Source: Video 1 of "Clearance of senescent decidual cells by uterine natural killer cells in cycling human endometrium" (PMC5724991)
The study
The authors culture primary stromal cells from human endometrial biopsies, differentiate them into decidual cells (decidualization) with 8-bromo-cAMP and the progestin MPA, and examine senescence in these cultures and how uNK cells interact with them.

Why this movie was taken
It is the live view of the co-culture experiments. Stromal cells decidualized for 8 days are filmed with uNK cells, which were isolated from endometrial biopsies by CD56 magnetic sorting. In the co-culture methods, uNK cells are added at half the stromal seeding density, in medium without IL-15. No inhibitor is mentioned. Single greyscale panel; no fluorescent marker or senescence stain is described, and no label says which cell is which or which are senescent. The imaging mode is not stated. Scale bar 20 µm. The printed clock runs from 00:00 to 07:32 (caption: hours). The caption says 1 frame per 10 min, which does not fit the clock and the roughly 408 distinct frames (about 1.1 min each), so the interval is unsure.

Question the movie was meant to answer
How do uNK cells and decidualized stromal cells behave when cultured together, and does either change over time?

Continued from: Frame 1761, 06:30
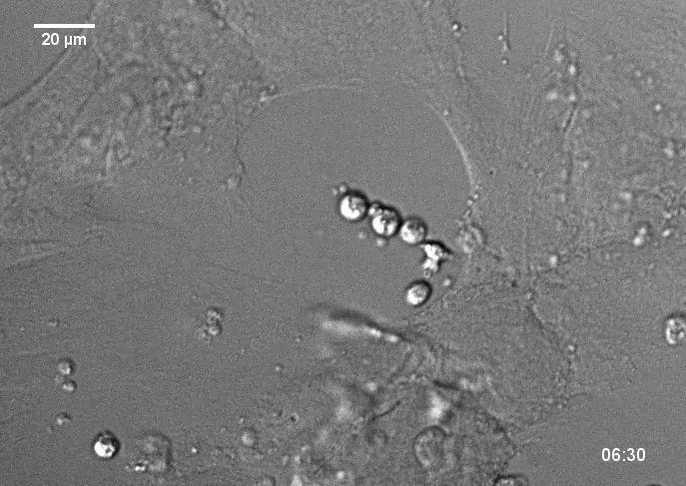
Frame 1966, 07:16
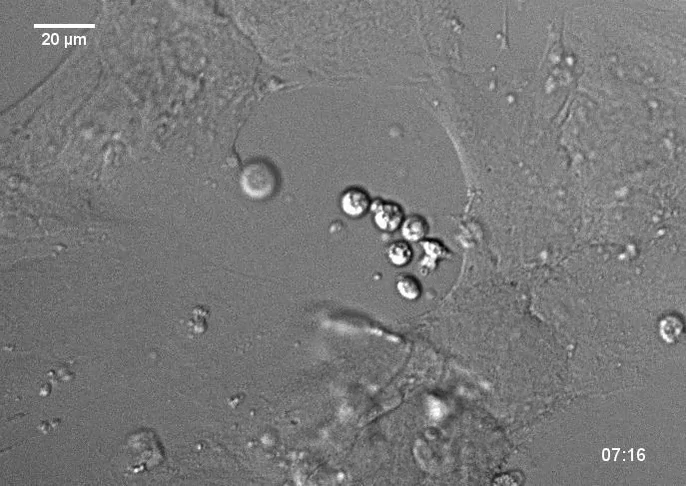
The group takes in a sixth round cell, probably another uNK cell, while a larger body drifts along a similar heading, so passive delivery again fits better than homing. The sixth cell covers about 125 µm at roughly 3 µm/min, then 6–8 µm/min between 06:46 and 06:54, before slowing. It stays round and bends into the space between newcomer and resident by about 07:03, so loose contact probably traps it. A larger out-of-focus round body, apparently suspended above the layer, then travels about 100 µm between 07:09 and 07:16, starting at some 12–15 µm/min. Without a surface to crawl on, it is most simply carried by medium flow.

The resident keeps turning and shifts about 3–4 µm toward the arriving cell around 07:01, while the other lymphocytes stay put. Tiny bodies shift and come away from the fifth cell, so not all contacts there hold.

Across the clearing, a stromal corner draws back about 7 µm, mostly between 06:46 and 06:54, leaving a sharper arc, consistent with residual tension. No spread stromal cell visibly lyses.

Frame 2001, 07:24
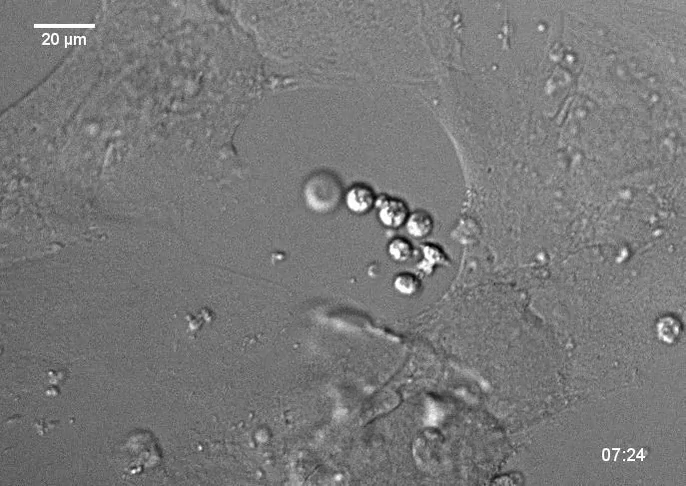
The lymphocyte group now appears to work as a trap, stopping a larger round body of uncertain identity. That body moves about 20 µm, mostly by 07:18, then stays against the fifth cell while still out of focus. Its abrupt stop there means it is not drifting freely overhead, as I suggested; it may be a larger, taller cell rolling near the surface. Rolling would still need something to drive it, such as flow or a slope.

Passive delivery has further support: a tumbling granular fragment, too small to be a lymphocyte, covers roughly 50 µm toward the clearing in these 8 min. Its heading differs from the round body's, so a single uniform flow is too simple. A tiny body also slips along the group and halts near the sixth cell.

The resident repeatedly turns its long axis almost in place, while the newcomer keeps its star-like outline apart from slight changes that tilt could explain. Neither shows whether it is alive or active. The clearing holds its shape, and no spread stromal cell visibly lyses.

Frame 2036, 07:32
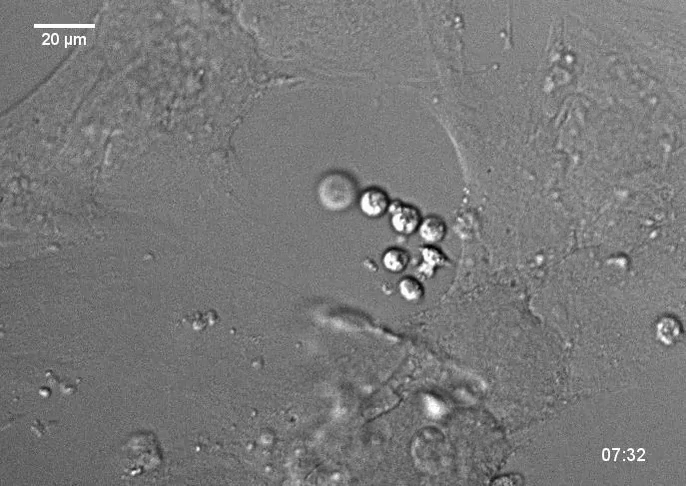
The presumed uNK chain now behaves as one loosely coupled unit: the large round body and the fifth, fourth and third cells shift together about 4–5 µm toward the stromal margin, mostly by 07:27, then nearly stop. Their spacing holds, and the third cell ends almost touching a granular body on that margin. Cell–cell adhesion could couple them, but a push from the large body or a weak current would look similar, so the "trap" is less firmly anchored than I implied.

The newcomer barely moves, probably because it is better attached, while the sixth cell separates from it by a few micrometres, so contacts remain selective. A tumbling fragment drifts about 30 µm to the sixth cell, again showing that loose material is carried here. The resident turns its long axis again without changing its outline, which could be rocking or activity.

The decidual clearing persists. To the film's end, lymphocyte-sized cells gather and change contacts, but no spread stromal cell visibly lyses; senescence-selective targeting cannot be judged here.

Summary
Decidual stromal cells form thin, adherent sheets, probably under actomyosin tension. In other work, uNK cells eliminate senescent decidual cells by granule release (PMC8251835). At 00:00 the sheets already border a smooth, nearly bare gap. A lymphocyte-sized cell crosses it and settles near a stromal margin from about 00:35–00:50; a stiff, star-shaped second joins by 02:20. Meanwhile the sheet retracts: a second clearing is distinct by 01:34 and reaches about 70 µm by 03:24. The strained bridge between the two spaces recoils by 03:32 and the last thread is gone by 03:54. The sheets then relax, with slight re-spreading around 05:03, but the clearing persists.

Further round cells join at about 03:54, 05:51, 06:14 and 07:03, making six, and a larger round body stops against them by 07:18. They make loose contacts, mostly with each other and in the clearing rather than on stroma. Tiny debris follows much the same route from the first minutes onward, often as fast as the cells, so current or rolling probably delivers most of them. No spread stromal cell visibly lyses.

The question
The movie answers it partly. The stromal sheet opens between 00:00 and 03:24 and parts by 03:54, then largely holds its shape, with its cells still spread. Presumed uNK cells gather beside it: two at the clearing's edge at 03:24, three at 04:38, four at 05:53 and six at 07:32. They turn, shift and change contacts but keep their outlines and form no evident stable synapse with stroma.

The movie does not show that one change causes the other, or that the small cells searched for stroma. Without markers, a culture lacking uNK cells or a death reporter, it cannot establish cell identity, viability, senescence, selective targeting or killing. The absence of visible lysis covers one field for 7.5 hours.

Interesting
1. The stromal bridge fails beside two lymphocytes (03:30–03:32). Stored tension alone could explain it, or uNK proteases or cytokines might weaken adhesions. The recoil is fairly certain; lymphocyte involvement is speculative. Test: film stroma alone, with uNK-conditioned medium, and with myosin or protease inhibitors.

2. Round cells repeatedly follow one curved route and stop against earlier arrivals (03:54–07:03). They peak at about 7–12 µm/min, while NK cells elsewhere average about 3 µm/min in directed migration (PMC4170134), and debris moves with them. Gathering is clear and passive delivery likely; any homing is uncertain. Test: add inert beads and dead cells, block chemokine receptors or integrins, and track labelled uNK cells.

3. The newcomer keeps one stiff, spiky outline for over five hours, only rotating, while the others stay round or egg-shaped. Resting blood NK cells also stay round while migrating, whereas IL-2-activated ones elongate (PMC3945532). The fixed shapes may therefore mean resting uNK cells, poor survival without added IL-15, or, for the spiky one, a dying or dead cell. The rigidity is clear, its meaning is not. Test: film with CD56, annexin V and calcium reporters, with and without IL-15.

